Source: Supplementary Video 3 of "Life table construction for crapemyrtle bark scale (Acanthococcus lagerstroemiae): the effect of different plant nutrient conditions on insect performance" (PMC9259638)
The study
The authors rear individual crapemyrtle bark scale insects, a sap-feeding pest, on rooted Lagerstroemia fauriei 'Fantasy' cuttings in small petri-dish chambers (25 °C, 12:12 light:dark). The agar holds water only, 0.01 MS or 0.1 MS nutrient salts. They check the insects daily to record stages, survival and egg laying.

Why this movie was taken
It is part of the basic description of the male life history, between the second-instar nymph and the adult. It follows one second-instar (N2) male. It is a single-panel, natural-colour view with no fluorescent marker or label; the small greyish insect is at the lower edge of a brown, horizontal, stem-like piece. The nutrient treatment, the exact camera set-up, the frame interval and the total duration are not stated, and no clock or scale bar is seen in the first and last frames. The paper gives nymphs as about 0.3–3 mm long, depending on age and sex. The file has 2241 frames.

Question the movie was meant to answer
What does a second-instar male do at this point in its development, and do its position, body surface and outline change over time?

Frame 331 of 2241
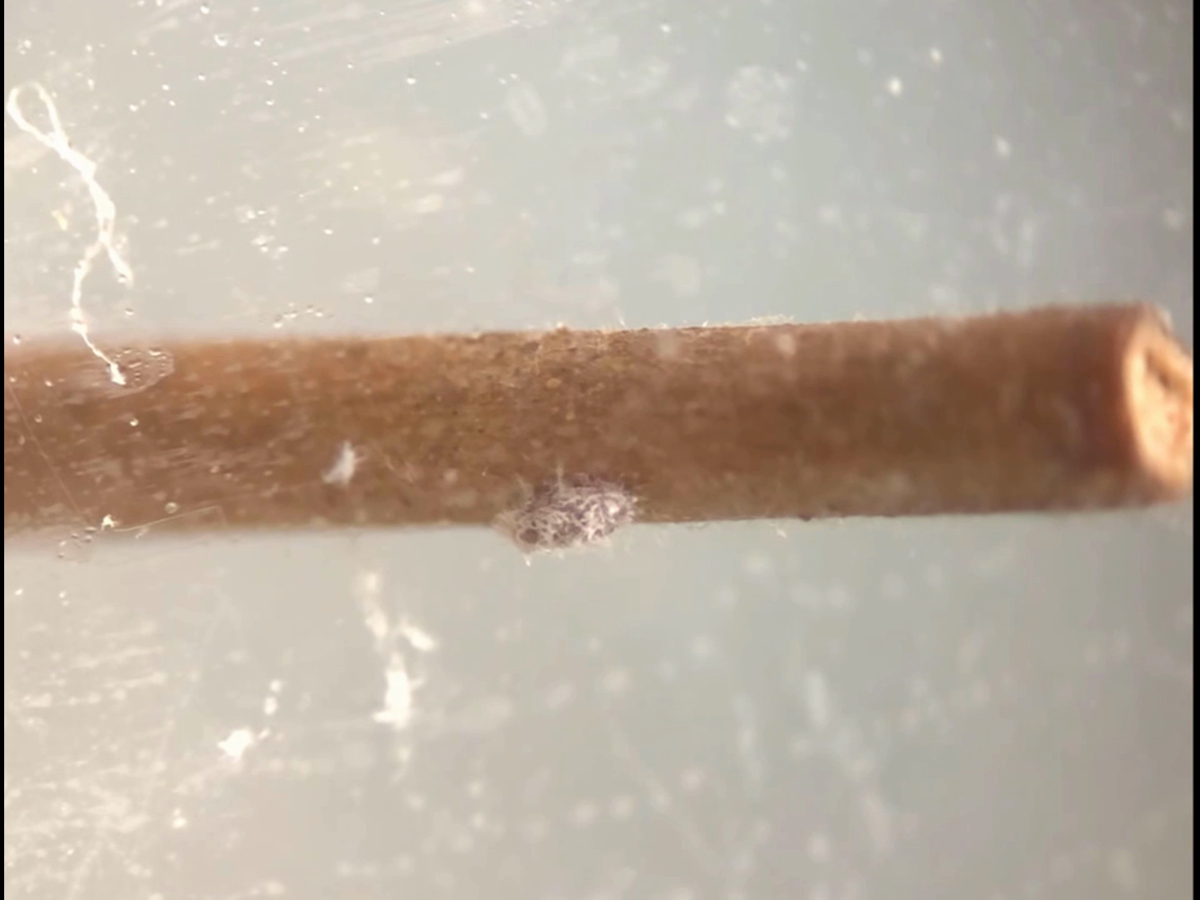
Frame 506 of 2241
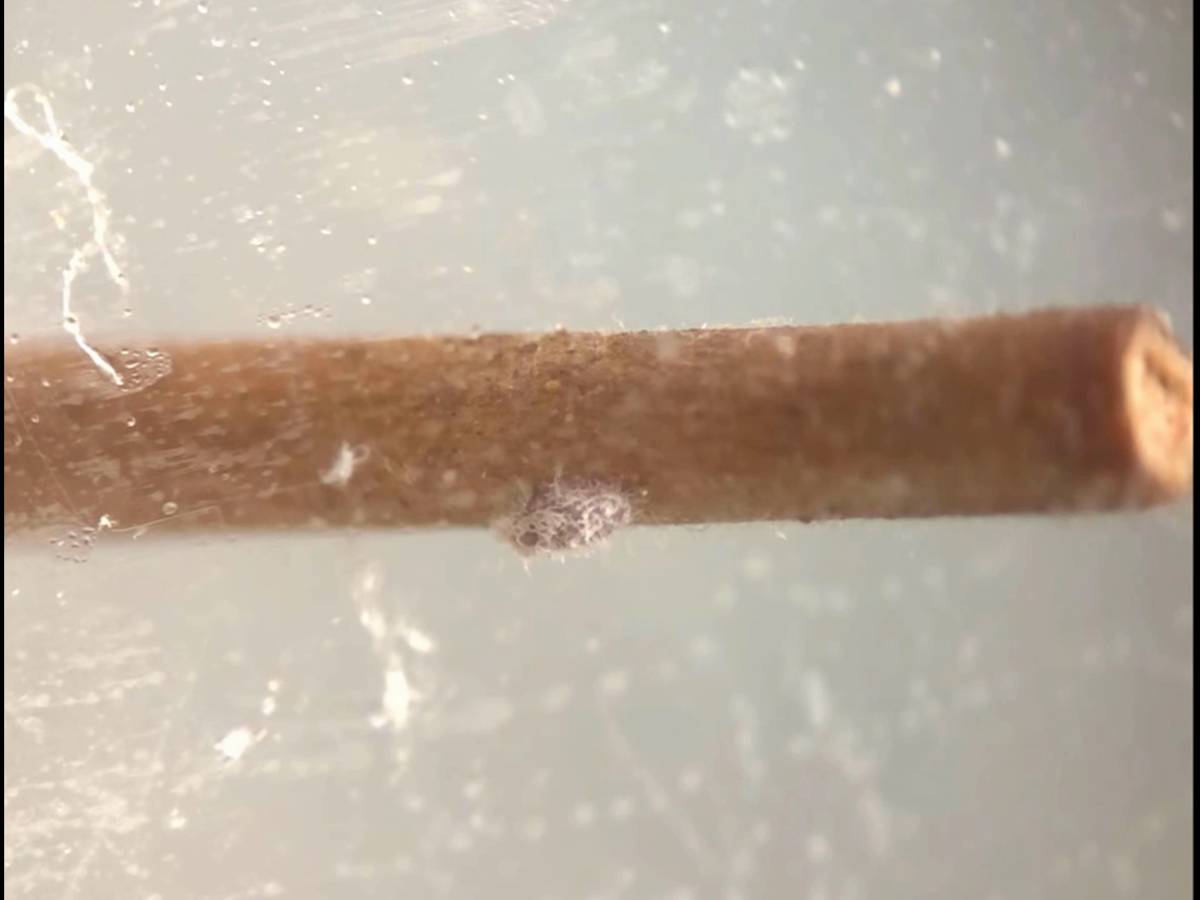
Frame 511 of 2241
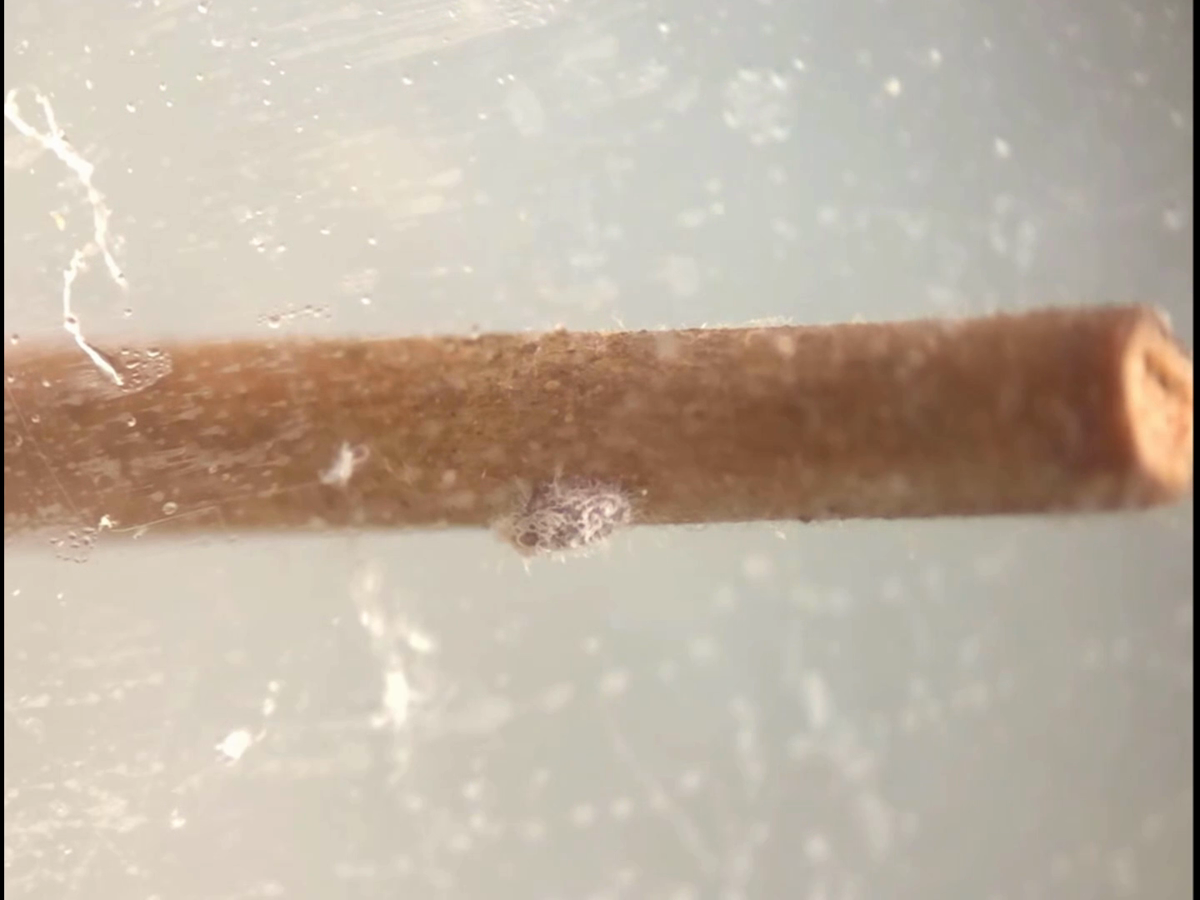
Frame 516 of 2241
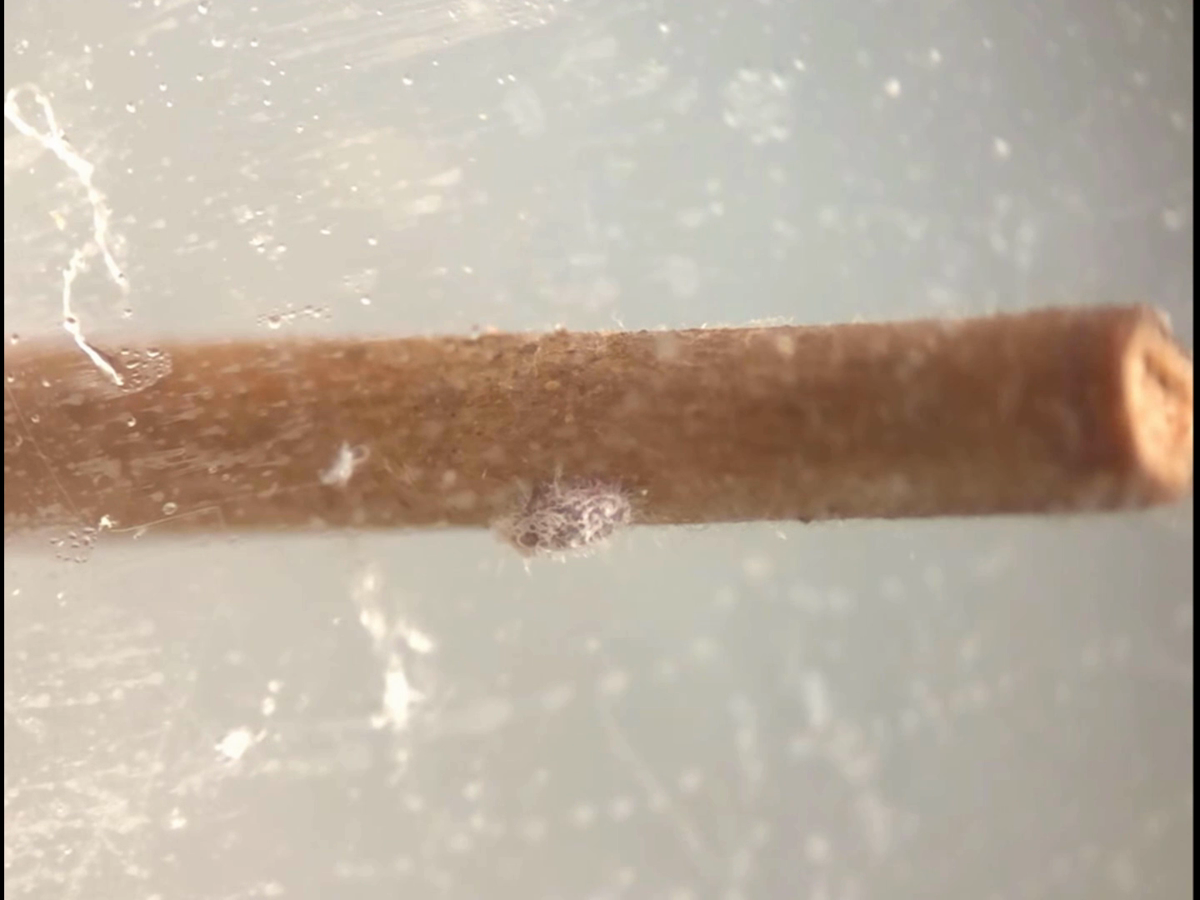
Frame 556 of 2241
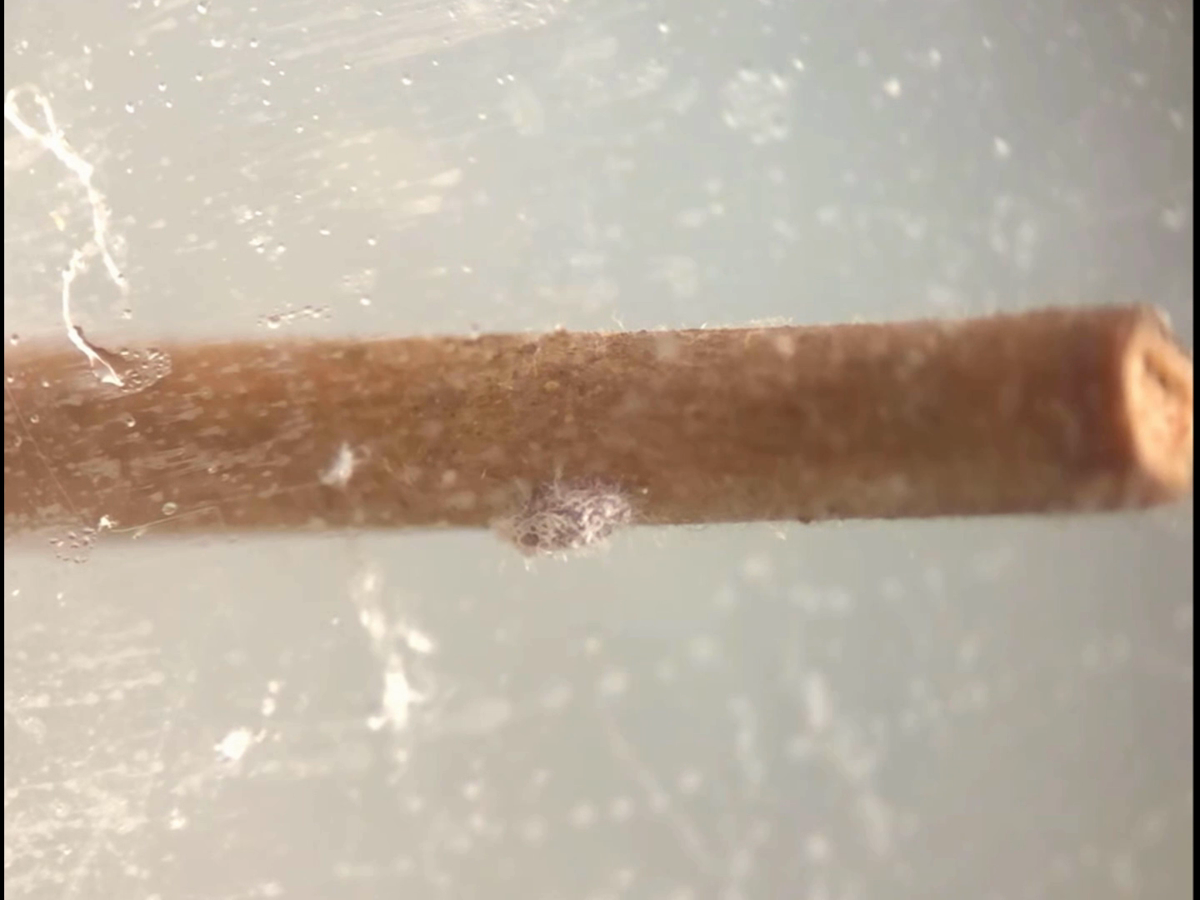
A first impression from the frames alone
The rocking bouts recur at nearly regular intervals while the sac forms. Earlier full-rate notes put bout onsets near frames 250, 555, 940, 1315, 1670 and 2085. That gives gaps of about 305, 385, 375, 355 and 415 file frames, with quiet rest between them and a stem that holds still. Bout length varies (about 115 to 260 frames) more than onset spacing, as a timer for onset would produce. The rearing used a 12:12 light:dark cycle, so one cycle could be a day, or an ultradian rhythm of secretion, or a response to lamp, temperature or humidity cycles. A daily rhythm would need about 73 distinct images per day (inference from 449 distinct images in 2241 frames). The background does not mention periodic movement in a sac-building male.

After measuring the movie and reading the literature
Male scale insect rocks in bouts while building its sac
While wrapping itself in a waxy sac, one male crapemyrtle bark scale shifted about in six main bouts that began at roughly even intervals, and the wax surface at its more mobile end changed about twice as fast during the bouts as during the rests.

Before pupating, a male crapemyrtle bark scale settles and covers itself with a felt of wax. The movie follows one male, and the felt goes from an open net to a nearly closed cover. The first reader said that the body rocks in bouts at nearly regular intervals. Tests that would prove a timer (more males, a clock, constant dark, logged temperature) cannot be run here.

The bouts are real. I tracked both ends of the insect against bark and debris. Six main bouts start near frames 233, 549, 917, 1297, 1677 and 2085. In 6 of 6, the left end moves about three times as far per step as in rest; debris and bark means do not change. The insect's spectrum peaks near 380 frames, the controls' do not, and shuffled data rarely match.

The regularity is weaker than it first looks. Gaps of 316, 368, 380, 380 and 408 frames vary by only 9%, but a smaller burst near frame 1505 counts as a seventh bout under some settings, and variation then rises to about 32%. At a stricter threshold of 0.6, six onsets remain under all settings. The claim that onset is tighter than length depends on the same choice. The gaps also lengthen, so this is a drifting cycle at most.

The felt at the left end changes more in each of 6 bouts than in any of 6 rests over equal windows (ratio 2.5); bark does not. At the right end the difference is not significant (p=0.13). Whether the change is new wax, moved threads or altered pose is untested. Pulsed secretion is not shown, because the outline measure was spoiled by exposure.

Refocus jumps do not explain the bouts, and stem position and brightness do not follow them. A temperature cycle is not excluded: droplet growth on one side has a weak peak at 396 frames (correlation 0.23). A daily cycle would span about six days, above the mean 4.6 days of this stage, so I infer shorter cycles; the frame interval is not stated.

None of 3 other movies opened shows sac building. A male moulting in a finished sac makes three unequal bouts and then rests.

The passages read in the paper, its Figure 1 and its captions report sac formation only. Ten searches found no periodic building in a male scale insect; the nearest paper opened describes pauses in moth cocoon spinning. Older coccid literature was not reachable.

Verdict: recurrent bouts in one male, roughly regular; an internal timer is possible but unproven.

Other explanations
1. Camera, refocus or vibration (about 3%): whole-frame jumps at 1-50, 510-640, 1796, 1990-2040 overlap the onset of bout 2 and fall inside bout 5, but bark windows lack the bouts.
2. Daily light:dark or free-running daily rhythm (about 8%): no dark phase; brightness power 0.034 in the 340-420 band, correlation -0.03. A permanent lamp or auto-exposure could hide room lighting. Six cycles would be about six days, above the mean 4.6 d of P1. For it: nothing beyond the rearing schedule.
3. Temperature or humidity cycle (about 12%): condensation rises almost steadily, but droplet growth rate has weak power in the band (0.106-0.117, against 0.33 for the insect); on one side its spectral peak is 396, close to the insect's 380, with correlation 0.23 (other side 0.06). Not excluded.
4. Bouts that merely look regular (about 12%): chosen by eye first, and counting the 1505 burst raises CV to about 32%; spectrum and shuffles argue against.
5. An animal inside the body, such as a parasitoid: nothing visible, not testable.

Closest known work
Nearest opened: PMC7770130, Plutella larvae spinning cocoons with motionless pauses late in the last spinning cycle. Same: shelter building interrupted by rests. Differs: silk spun by the head, progressive pauses, no even bout spacing in passages read. Left as new: bouts at nearly even spacing in a wax-building male scale insect, one animal.
PMC7029867 (opened): cecropia uses silk length plus a proposed interval timer. Same: timed cocoon building. Differs: one-off window, silk.
PMC4368535 (opened): female melaleuca psyllids produce waxy honeydew balls about every 16-25 min or longer. Same: repeated wax-related act in a sap feeder. Differs: adult excretion.
PMC5198226, PMC9142946, PMC9224517 (opened): this species' biology, cochineal stage durations, feeding recordings; no rhythmic building in passages read.
PMC9259638 (opened): the same movie; sac formation, not bouts.
Memory only: armoured scales swing the body when making the cover; a check found no paper on it.

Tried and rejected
Outline area as growth measure: rejected; spoiled by exposure and colour changes, and it did not separate bouts from rests. Droplet texture as environmental clock: weak, not clean. Onset count: depends on threshold and merging, 5-8 bouts. Right-end texture: no significant difference. The control 99th percentile is 1.33 px/step, above mean bout steps, so single steps are not decisive. Bark patch power at 622 frames (0.17) shows that slow non-insect variation exists. The Video 2 and Video 4 comparison is coarse: encoder spikes about every 128 frames in Video 4, and whole-frame jumps in Video 2. The 73-images-per-day estimate is arithmetic only; there is no time base. Checks stopped part-way on memory and a check on an argument error; printed parts of a check are used.

